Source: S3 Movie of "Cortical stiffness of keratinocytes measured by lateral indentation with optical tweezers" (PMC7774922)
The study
The authors push a bead held by optical tweezers sideways into cultured human keratinocytes to measure cortical stiffness, comparing immortalized wild type cells (NEB1), immortalized keratin 14 mutant cells (KEB7) and primary wild type cells (NHEK2).

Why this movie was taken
Indentation is done on single, non-confluent cells, on a side without extensive lamellipodia, so the usual behaviour of the cells matters for the method. This is one of three time-lapse recordings with the same caption, each of a typical NEB1 cell (derived from a healthy person's skin). No treatment is mentioned. It is a single greyscale transmitted-light panel with no fluorescent marker; the exact contrast method and the time since seeding are not stated. The caption gives a total of 3 h; with 60 frames that is about 3 min per frame if evenly spaced (interval not stated, no clock printed). Scale bar 25 µm.

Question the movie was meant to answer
How does a single NEB1 cell behave over 3 h, in position and in shape?

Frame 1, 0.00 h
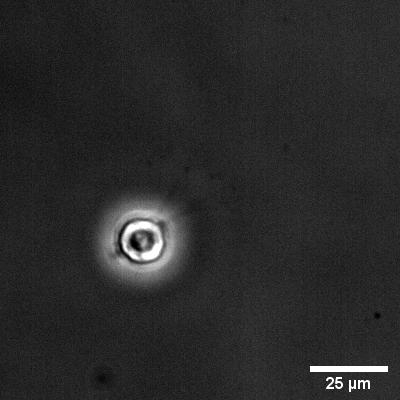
The system is a single human epidermal keratinocyte of the NEB1 line, sitting alone on the dish without neighbours to form desmosomes or adherens junctions. Its shape reflects a balance: an actomyosin cortex under the membrane pulls the cell toward a sphere, while Arp2/3-driven actin growth in lamellipodia and integrin adhesions to the substrate flatten it. A keratin 5/14 filament network runs through the cytoplasm and, from other work, adds mechanical resilience. The study asks how stiff the cortex is when a bead is pushed in from the side. This recording, with no bead in view, asks how far an undisturbed cell moves and reshapes over 3 h, since either would disturb such a measurement.

At the start, cortical tension appears to dominate. The cell is compact and nearly circular, about 14 µm across, and its strong refraction, with a bright rim and wide halo, indicates a tall, rounded body rather than a spread one. Small, faint projections at two roughly opposite sides of its edge may be early lamellipodia, blebs or adhesion remnants; no broad lamellipodium is evident. The cell could be recently seeded and not yet spread, temporarily retracted, or rounded for mitosis; one frame cannot separate these.

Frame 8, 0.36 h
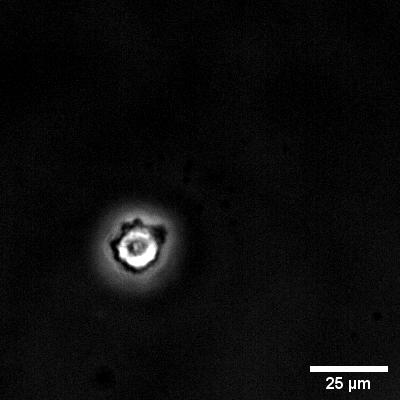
The keratinocyte starts to push out its edge while its body stays round, as if making first attempts to spread: actin assembly and, where it grips, integrin adhesion begin to work against cortical tension. Within the first 3 min a thin lobe grows at one of the two sides that already bore faint projections, and by about 6 min the opposite side is ruffled too. An uneven, low skirt then encircles the body. The tall, refractile centre shrinks by about 1 µm, but the whole cell widens by only about 1 µm on average; single lobes carry its longest dimension from about 17 to 19-20 µm. So little ground is held.

The lobes swell, split and shrink from frame to frame, so few of them probably rest on mature adhesions. They could be ruffling lamellipodia or blebs; blebs often turn over within a minute, too fast for 3 min sampling.

The body shifts only about 2-3 µm, roughly away from the most active lobes, so protrusion is not yet driving directed migration. No division has occurred, but mitotic rounding is not excluded.

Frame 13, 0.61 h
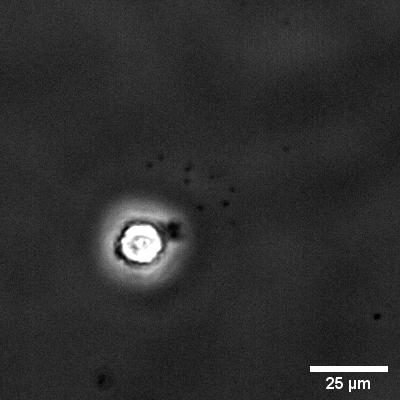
The keratinocyte is concentrating its protrusions on one side without yet spreading. The lobes around the rest of its edge have mostly withdrawn, apart from a small bump on the opposite side. The active side first carries two small bumps, then a thin projection, then a compact knob 4-5 µm across at about 0.51 h. By the next frame the knob has nearly gone, and at 0.61 h a two-part lobe extends from almost the same place on a narrower neck.

This recurrence suggests a persistent local weakness in the cortex or membrane attachment, favouring repeated blebs, or a local Rac/Arp2/3 hotspot making ruffles. The rounded knob leans slightly toward blebbing, but actin is not labelled.

The body remains round and shifts only about 2 µm toward the lobe, mostly in the last two frames, so traction is possible but unproven. Without the lobe, the cell is about 16 µm wide, close to its starting size, so cortical tension has so far cancelled each attempt to spread.

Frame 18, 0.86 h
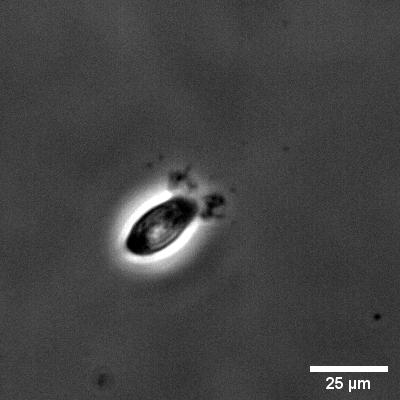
The keratinocyte breaks its round symmetry and polarises, which now looks like true spreading. At 0.66 h lobes still project from both poles. By 0.71 h the body has become oval and its bright, refractile interior has turned mostly dark. A focus change is unlikely, because specks on the dish stay equally sharp. Yet the body covers about the same area, roughly 210 µm², so this abrupt change may mark only a small drop in thickness; flattening is gradual, with the area reaching about 260 µm² by 0.86 h as the body lengthens to about 26 by 12-13 µm.

The long axis points at the recurrently active side. That end advances about 14 µm while the rear body edge creeps about 4 µm and its small projection disappears, moving the cell centre about 8 µm. Front adhesions are therefore probably carrying traction, with actomyosin contraction narrowing the flanks.

Two irregular, reshaping lobes now lead, probably joined to the body by thin lamella masked by the halo. They look more like ruffling lamellipodia, so I withdraw my lean toward blebbing. Lengthening with a single body and no furrow makes mitotic rounding unlikely.

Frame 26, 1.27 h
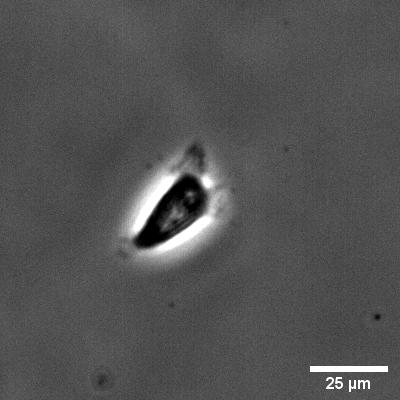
The keratinocyte consolidates its polarity, with a broad protrusive front and a tapered rear, but its early advance soon slows. Most body movement comes by about 1.02 h: the front gains about 5 µm, and between 0.97 and 1.02 h the rear pulls in about 2.5 µm within one frame, shortening the body from nearly 29 to about 27 µm. Contraction has probably broken some tail adhesions there. After that the front creeps forward only about 1 µm and the tail holds, then lengthens backward by 1-2 µm at 1.27 h, leaving a wedge about 29 µm long. The remaining tail adhesions probably resist release; a faint extension there, clearest at 1.27 h, could be a retraction fibre or a small new protrusion.

At the front, clumpy lobes give way to several short projections, then by 1.22-1.27 h to two thin sheets reaching some 8-10 µm ahead. This supports lamellipodia over blebs. Because the sheets point in different directions, they may compete for traction, slowing the cell. The long flanks stay smooth, without visible lamellipodia, probably because actomyosin tension suppresses protrusion there; such flanks are the kind of edge the indentation method needs.

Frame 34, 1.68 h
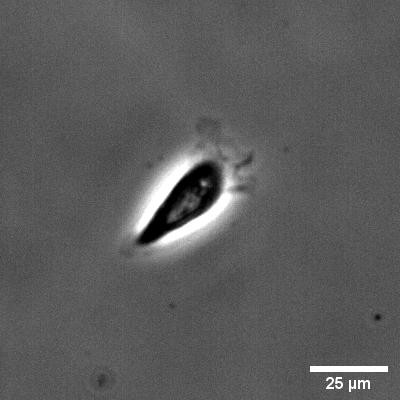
The keratinocyte advances its front again while its tail stays anchored, so it moves largely by stretching. The front of the body gains about 8 µm, nearly all of it after 1.37 h and fastest until about 1.5 h, and the rear about 1 µm, lengthening the body to about 35 µm. The tail is blunt from about 1.42 to 1.53 h, then tapers again without letting go; forward pull against remaining adhesions, with flank contraction, would explain this. A faint rounded lobe beyond the tail, just visible at 1.53 h and clearer by 1.63 h, lies close to the extension seen at 1.27 h. It could be a small protrusion or a thin rear margin still attached to the dish.

At the front, one sheet opens into a thin fan by 1.42-1.47 h, then gives way by 1.53 h to compact dark clumps, probably lamellipodium that failed to adhere and folded up as ruffles. By 1.63 h a broader, ragged, creased front has replaced them, and at 1.68 h it reaches up to about 14 µm ahead. Individual sheets are thus short-lived, but polarity persists. The flanks remain smooth.

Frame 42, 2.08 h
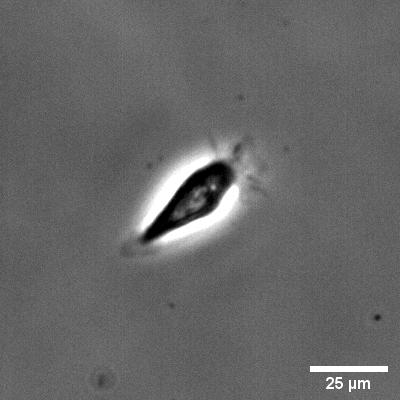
The keratinocyte steers slightly while its advance slows, as the two halves of its front compete and one loses. The thin sheet on one side of the front, still broad at 1.73 h, shrinks by 1.83-1.88 h and leaves a thin spike, probably a retraction fibre or filopodium. The other side keeps making short-lived, creased ruffles. The front of the body moves about 4 µm, veering a few degrees toward that side, which supports my guess that separate sheets compete for traction.

The dense tail tip ends only about 1 µm further forward, so the body lengthens slightly, to about 37 µm. At 2.03 h the tip briefly reaches 2-3 µm back into the faint lobe, then withdraws within a frame. The lobe itself stays almost in place and becomes clearer, so it is probably a thin, adherent trailing edge still continuous with the cell, into which cytoplasm can move.

By 2.03-2.08 h one flank curves inward near the front, making the wedge more spindle-like; cortical tension between adhesions could do this. Both flanks still lack visible lamellipodia.

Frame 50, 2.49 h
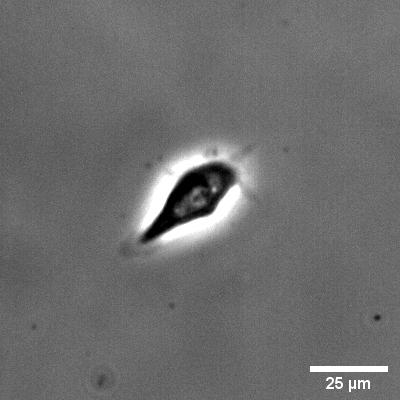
The keratinocyte has stalled: it stays polarised but no longer converts protrusion into net travel. The front of its body shifts at most 1 µm, mostly sideways, so forward traction is probably balanced by tail adhesion and cortical tension. The dense tail tip is not idle: it draws in about 2 µm by 2.29 h, then pushes back about 3 µm by 2.39 h with a small side prong, and returns to its starting place by 2.44 h. Length therefore varies between about 35 and 38 µm around 37 µm. The faint trailing lobe stays in place, darkening briefly at 2.34 h, consistent with a still-attached rear edge that can reactivate for a moment.

Ruffles keep forming on both sides of the front until about 2.34 h, so the one-sided competition I described has no lasting winner. By 2.44 h the front shows mainly two thin, diverging spikes, fainter at 2.49 h. These could be retraction fibres, filopodia or the folded margins of a sheet too thin to see.

From about 2.29 h the front half widens by about 1 µm while the rear stays narrow, making a tadpole shape; as protrusion ahead weakens, cortical tension may be gathering cytoplasm in the front half. Small irregularities beside the front at 2.19 and 2.49 h may be brief protrusions.

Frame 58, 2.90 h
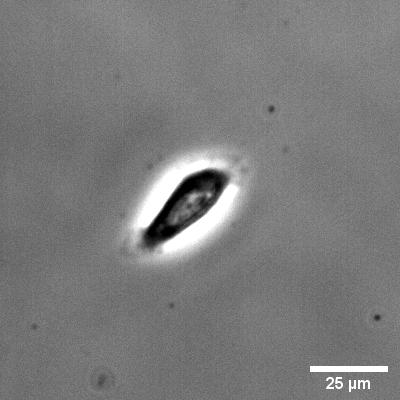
The keratinocyte is losing its front-rear polarity: protrusion fades at the front and reappears at the tail. The front makes one more short, spiky projection at about 2.64 h, then keeps only faint remnants, and the body edge there slips back some 2-3 µm. Forward adhesions have probably weakened, letting cortical tension pull the front in. The bump I noted beside the front does not persist.

At the tail, a small side bump at 2.64 h grows into a ragged ruffle by 2.69-2.75 h, then gives way by 2.85 h to a low lobe around a blunter rear. This is probably renewed Rac/Arp2/3-driven actin assembly, perhaps no longer suppressed by tail contractility. The older trailing lobe fades, so it may be retracting or remodelling.

The body shortens to about 35 µm and its tadpole shape evens out as the rear widens, possibly as cytoplasm flows back. Because the tail barely moves, this suggests the beginning of a reversal, without proving one. The long flanks remain mostly smooth.

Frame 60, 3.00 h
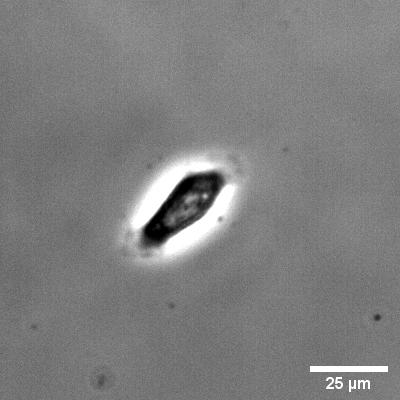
The keratinocyte continues shifting its protrusive activity to the former tail, and its body begins to follow slightly. A ragged lobe appears at one corner of the tail at 2.95 h, and by 3.00 h faint, uneven protrusions fringe the broader rear, extending several micrometres past it. The front body edge withdraws another 1-2 µm while the dense rear creeps outward by at most 1 µm, leaving the body about 34 µm long. This modestly strengthens the case for reversal, probably through weaker front adhesion and renewed actin assembly behind, but a few minutes cannot show sustained travel. A tiny spike on the flank near the front at 2.95 h is nearly gone one frame later. The paler central region with dark spots is probably an intact nucleus with nucleoli, consistent with interphase.

Over 3 h, this cell changed from a round body to an elongated one. Its centre moved about 22 µm from the start by 2.5 h, mostly before 2 h, and then slipped back, ending about 17 µm away, half a final body length. Its long flanks stayed largely free of lamellipodia, suiting lateral indentation over minutes, although shape and polarity can drift during longer measurements.

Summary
This single NEB1 keratinocyte balances cortical tension, which rounds it, against protrusion and substrate adhesion, which spread it. Actin assembly and actomyosin contraction are the probable drivers, but neither is labelled.

From 0 to 0.61 h the cell stayed round, about 14-17 µm wide, while short-lived lobes formed, mainly at one side, without lasting gain in area. Between 0.66 and 0.71 h it became oval and lost its bright interior, then elongated towards that side; its area grew gradually, from about 200 to 290 µm² by 1.27 h, so flattening was gradual too. After one quick tail release near 1.0 h it was a wedge about 29 µm long, with ruffling sheets in front and a tapered tail. From 1.37 h the front advanced while the tail lagged, so stretching contributed much of the movement, until the cell stalled at about 37 µm between 2.08 and 2.49 h. The tail made a brief prong at 2.39 h. After about 2.6 h front protrusion faded, the front withdrew and ruffles appeared at the tail. At 3.00 h the cell was about 34 µm long, with a blunter rear and weak protrusions at both ends. It did not divide.

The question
The movie answers clearly for this cell, but only partly for NEB1 cells in general. The centre of the body had moved about 19 µm by 1.68 h and 22 µm by 2.49 h, but was about 17 µm from its start at 3.00 h. By then the leading body edge had gained about 25 µm and the rear about 8 µm. Shape changed from round (0.00 and 0.61 h) to wedge (1.68 h), tadpole (2.49 h) and blunt elongated form (3.00 h). The authors' shared caption says there is no notable cell migration. That fits if it means sustained travel: this cell moved about half its final body length, largely by polarising and stretching, then stalled and slipped back. In the two companion recordings cells also reshaped and shifted by roughly 5-20 µm without travelling steadily; one cell alternated between rounder and longer forms, and two others ended as broad, flat discs or ovals. This cell stayed narrower and thicker than those two. Once elongated, it kept long flanks largely free of visible lamellipodia, so it suits indentation lasting minutes. No indentation is shown in this movie, so stiffness cannot be judged.

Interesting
The side that protruded repeatedly while the cell was round became its front. This may mean that a local Rac/Arp2/3 hotspot or early adhesion set polarity before spreading. I am moderately confident of the link, less of the cause. Imaging actin, Rac activity and paxillin, with local Rac photoactivation, would test it.

Small dark spots lay on the substrate ahead of the round cell from the first minutes, clustered where it later advanced and sparse elsewhere; some remained at 1.68-3.00 h. They could be residues of an earlier footprint: migrating human keratinocytes leave laminin-332 on their trails (PMC3341393). The round start would then be a retraction rather than fresh seeding. Confidence is low to moderate, because debris would look similar and dense laminin-332 matrix tends to hold keratinocytes in place (PMC3341393). Recording earlier, labelling membrane and staining laminin-332 would distinguish these.

Front withdrawal accompanied renewed protrusion at the tail. The two poles may compete for Rac activity or through membrane tension, which in neutrophils lets one front inhibit others at a distance (PMC4900667). I am confident of the sequence, but not of the mechanism or of a full reversal. Longer tracking, a Rac biosensor and local inhibition of one pole would test it.

